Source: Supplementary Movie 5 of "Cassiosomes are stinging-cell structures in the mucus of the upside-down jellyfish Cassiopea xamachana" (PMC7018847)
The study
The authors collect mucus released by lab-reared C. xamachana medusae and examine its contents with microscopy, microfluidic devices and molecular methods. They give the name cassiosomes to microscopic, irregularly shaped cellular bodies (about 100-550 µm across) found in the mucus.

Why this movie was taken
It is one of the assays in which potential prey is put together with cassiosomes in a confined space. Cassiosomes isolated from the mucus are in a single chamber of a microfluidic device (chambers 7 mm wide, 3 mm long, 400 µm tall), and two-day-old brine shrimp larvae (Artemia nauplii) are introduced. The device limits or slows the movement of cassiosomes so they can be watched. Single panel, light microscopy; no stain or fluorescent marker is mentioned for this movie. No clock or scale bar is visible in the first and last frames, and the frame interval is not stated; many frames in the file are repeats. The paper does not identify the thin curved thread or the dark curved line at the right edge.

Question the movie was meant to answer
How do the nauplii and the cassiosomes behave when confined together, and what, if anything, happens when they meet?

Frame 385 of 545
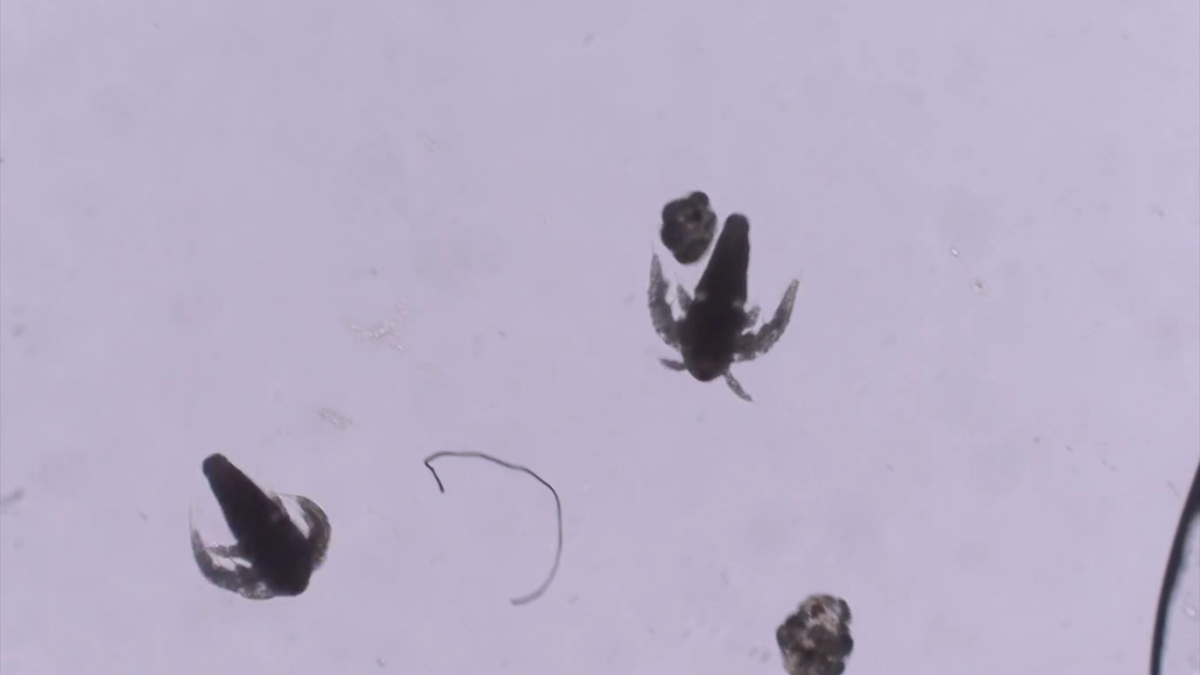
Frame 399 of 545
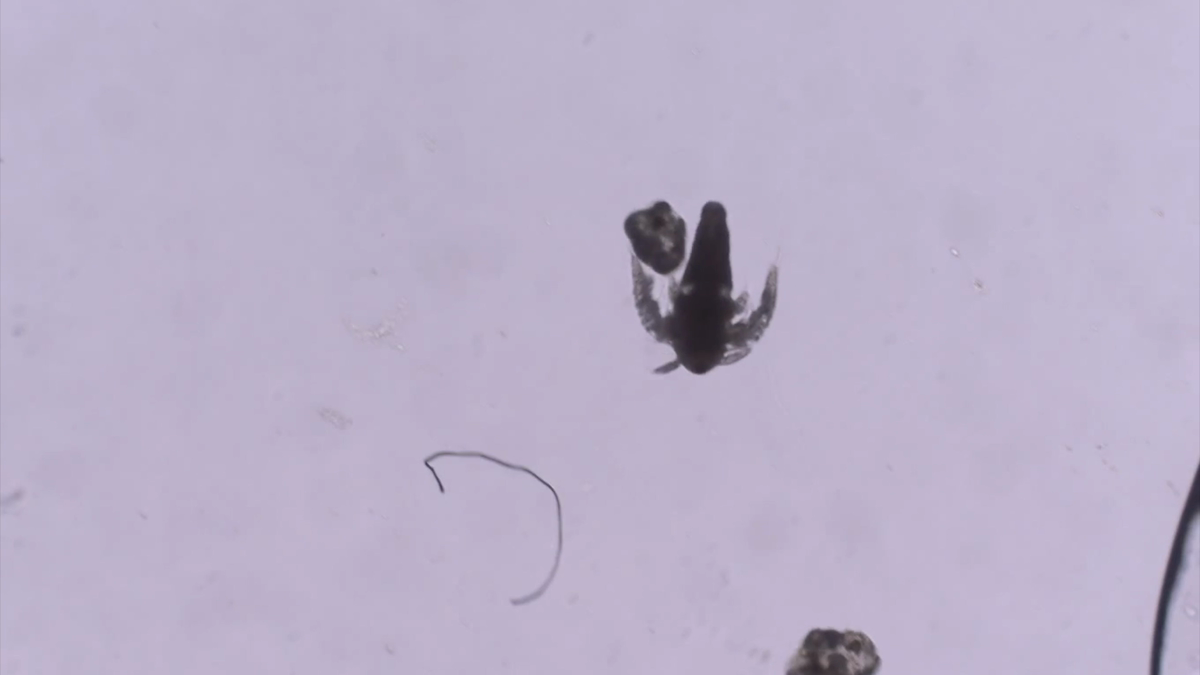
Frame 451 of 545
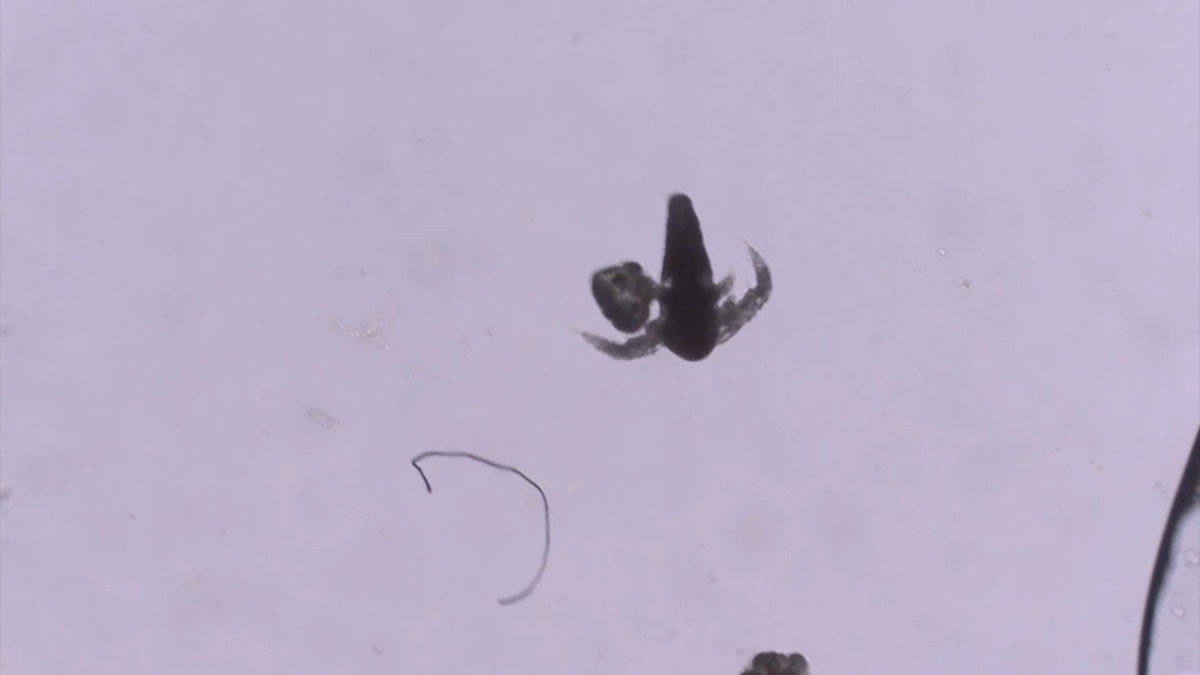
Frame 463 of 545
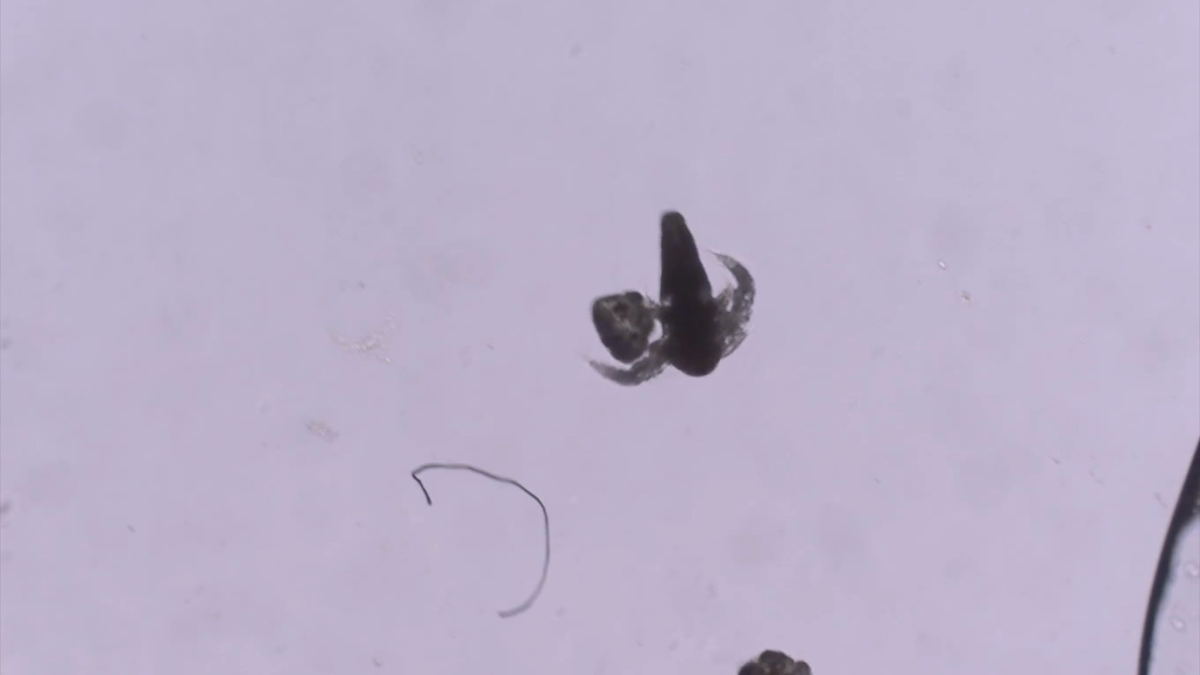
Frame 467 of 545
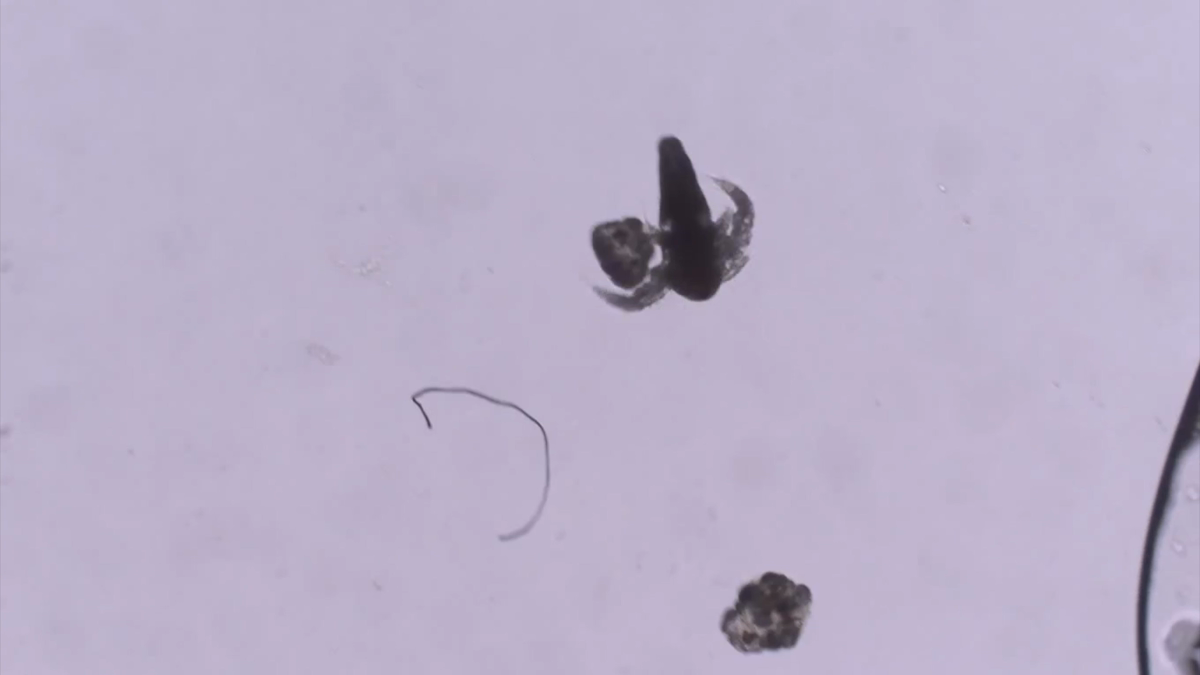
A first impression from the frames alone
The captured cassiosome seems to keep travelling on one smooth arc around the larva, at close to its free creeping pace. Corrected for view shifts using the thread, the cassiosome moves from the trunk-tip side, down the flank and then under the head side on a continuous counterclockwise arc. The larva's centre stays almost in place. Rough contact-sheet readings give a fairly even pace of about half a display pixel per frame, similar to or slightly below the free cassiosomes. The pace continues through the larva's quiet phases (385-406 and 497-543) as well as its limb movements. This separates the late motion into a mover and a passenger: a loosely held cassiosome may go on swimming by cilia and crawl around its prey, so that new cuticle meets new stinging cells. The notes treat the headward shift and the final joint turn as separate events, but they may be one process. That cilia drive it is inference.

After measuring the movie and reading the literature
Stuck stinging body and prey turn together
In one filmed capture, a jellyfish stinging body kept moving after it stuck to a brine shrimp larva, but most of its late path came from larva and stinging body turning together, and what powers the turn was not tested.

The tests that would name the motor are missing: no arrested cilia, no dead larva, no flow tracers. The one control I could run went against a general effect. In the dish assay 16 of 45 nauplii turn slowly by more than 10 degrees, but 9 of 31 with lasting cassiosome contact do so against 3 of 6 with little contact (p=0.37; a check, imperfect contact mask). The claim is therefore limited to one captured pair, 1 of 1.

In that pair the first reader saw something real. After duplicate frames and view shifts were handled, cassiosome and larva were tracked separately. The cassiosome's bearing about the larva advances 132 degrees counterclockwise, and it moves in 13 of 13 time bins. In the last five bins visible limb change is lowest, yet it still covers 10-15 pixels per 12 file frames.

It is not one crawl around a still larva. The larva itself turns 66 degrees. From 384 to 418 the two turn mostly together (46 and 44 degrees) while the larva twitches. From 418 to 466 the cassiosome truly slips headward, 67 pixels from where rigid carriage would put it, with the left antenna swinging along. From 466 to 542 the limbs are nearly still and the pair turns together again (46 and 42 degrees); trunk registration confirms the larva's turn (43 degrees). Here the cassiosome also pivots 24-34 degrees on the larva. Its position along the body falls and then rises, for a net gain of only 5-8 pixels, so steady crawling is not shown. Keeping the headward shift and the late joint turn as separate events is better supported than merging them.

Its late pace resembles that of one free cassiosome (3-22 pixels per bin) and is about half that of the other (21-25), probably the one later captured.

What drives the late turn is inference. Ciliary thrust leads: the background is still, one free cassiosome turns the opposite way in the same frames, and the paper says cilia propel cassiosomes. But hidden limbs, local flow in a tube-fed device and thread recoil remain open, and cassiosome motion still correlates with limb change (0.63). I put cilia at one in two.

The source passages, Fig. 3 and Supplementary Fig. 1 show motile free cassiosomes and attached ones, with nothing found on motion after capture. Nematosomes that subdue Artemia are the nearest parallel outside it. That a ciliated body may keep beating after sticking is unsurprising; what remains new is the measured motion of one pair.

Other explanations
1. One continuous crawl round a passive larva (first reader). For: bearing rises almost steadily. Against: rigid turning explains most motion in two of three intervals (44 of 46 and 42 of 46 deg). 0.1.
2. Larval movement, including hidden limbs. For: correlations with limb change (lab motion 0.63; headward slip 0.69), twitch at 418, antenna swinging with the slip. Against: in the last five bins visible limb change is lowest and motion goes on; at 430-444 most slip happens with little free-antenna change. Main driver of 384-466: 0.5; of 466-542: 0.25.
3. Local flow. For: the device is fed by tubing and syringes, nauplii in Movie 2 turn without clear contact, no tracers. Against: still background, opposite turn of the 1 free cassiosome then in view. 0.15 for the late interval.
4. Recoil or twist of discharged threads. Not testable; might give the pivot of 24-34 deg. 0.1 as main late motor.
5. Tracking or view artefact. Against: two larva registrations agree within about 2 deg for the late turn; duplicates within about 0.3 px and 0.3 deg. Below 0.03 for the turn, about 0.15 for the exact size of the pivot.

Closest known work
Nearest: PMC7018847 (opened, passages and Fig. 3), the source. Same: motile ciliated cassiosomes, attachment and killing of Artemia. Left as new: the measured motion after capture, in one pair.
PMC4877951 (opened, passages): Nematostella nematosomes, ciliated stinging-cell clusters that attach to and subdue Artemia; motion after attachment not mentioned in the passages read.
PMC10826341 (opened, passages): C. andromeda cassiosomes moved by cilia; no prey-contact motion in those passages.
PMC8698115 (opened, passages): human sting reports.
PMC6336149 (search abstract only, not opened): model circle swimmers follow a fixed obstacle; no adhesion or movable prey.

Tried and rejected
Withdrawn from my first version: (a) Movie 2 as a supportive repeat, after the contact test found no relation (its contact mask also outlines some pale nauplii, so the test is weak in both directions, and only 6 nauplii had little contact); (b) one slip phase spanning 384-466, since 384-418 is mostly joint turning; (c) 'close to rolling without slip', since position first falls then rises and net headward creep is only 5-8 px while 33 deg of rolling needs about 19 px; the match appears only if one starts at 480; (d) 'about half the free pace' as a general statement, since the second free cassiosome has a similar pace.
Also rejected: first tracker, which jumped to the trunk tip at 406; upper free track at 211-226 and 331-334, where a nauplius touches the cassiosome; frame-to-frame limb correlation, confounded by uneven frame timing, redone in bins; a fixed turning sense, since Movie 1 has both (sparse tracks).

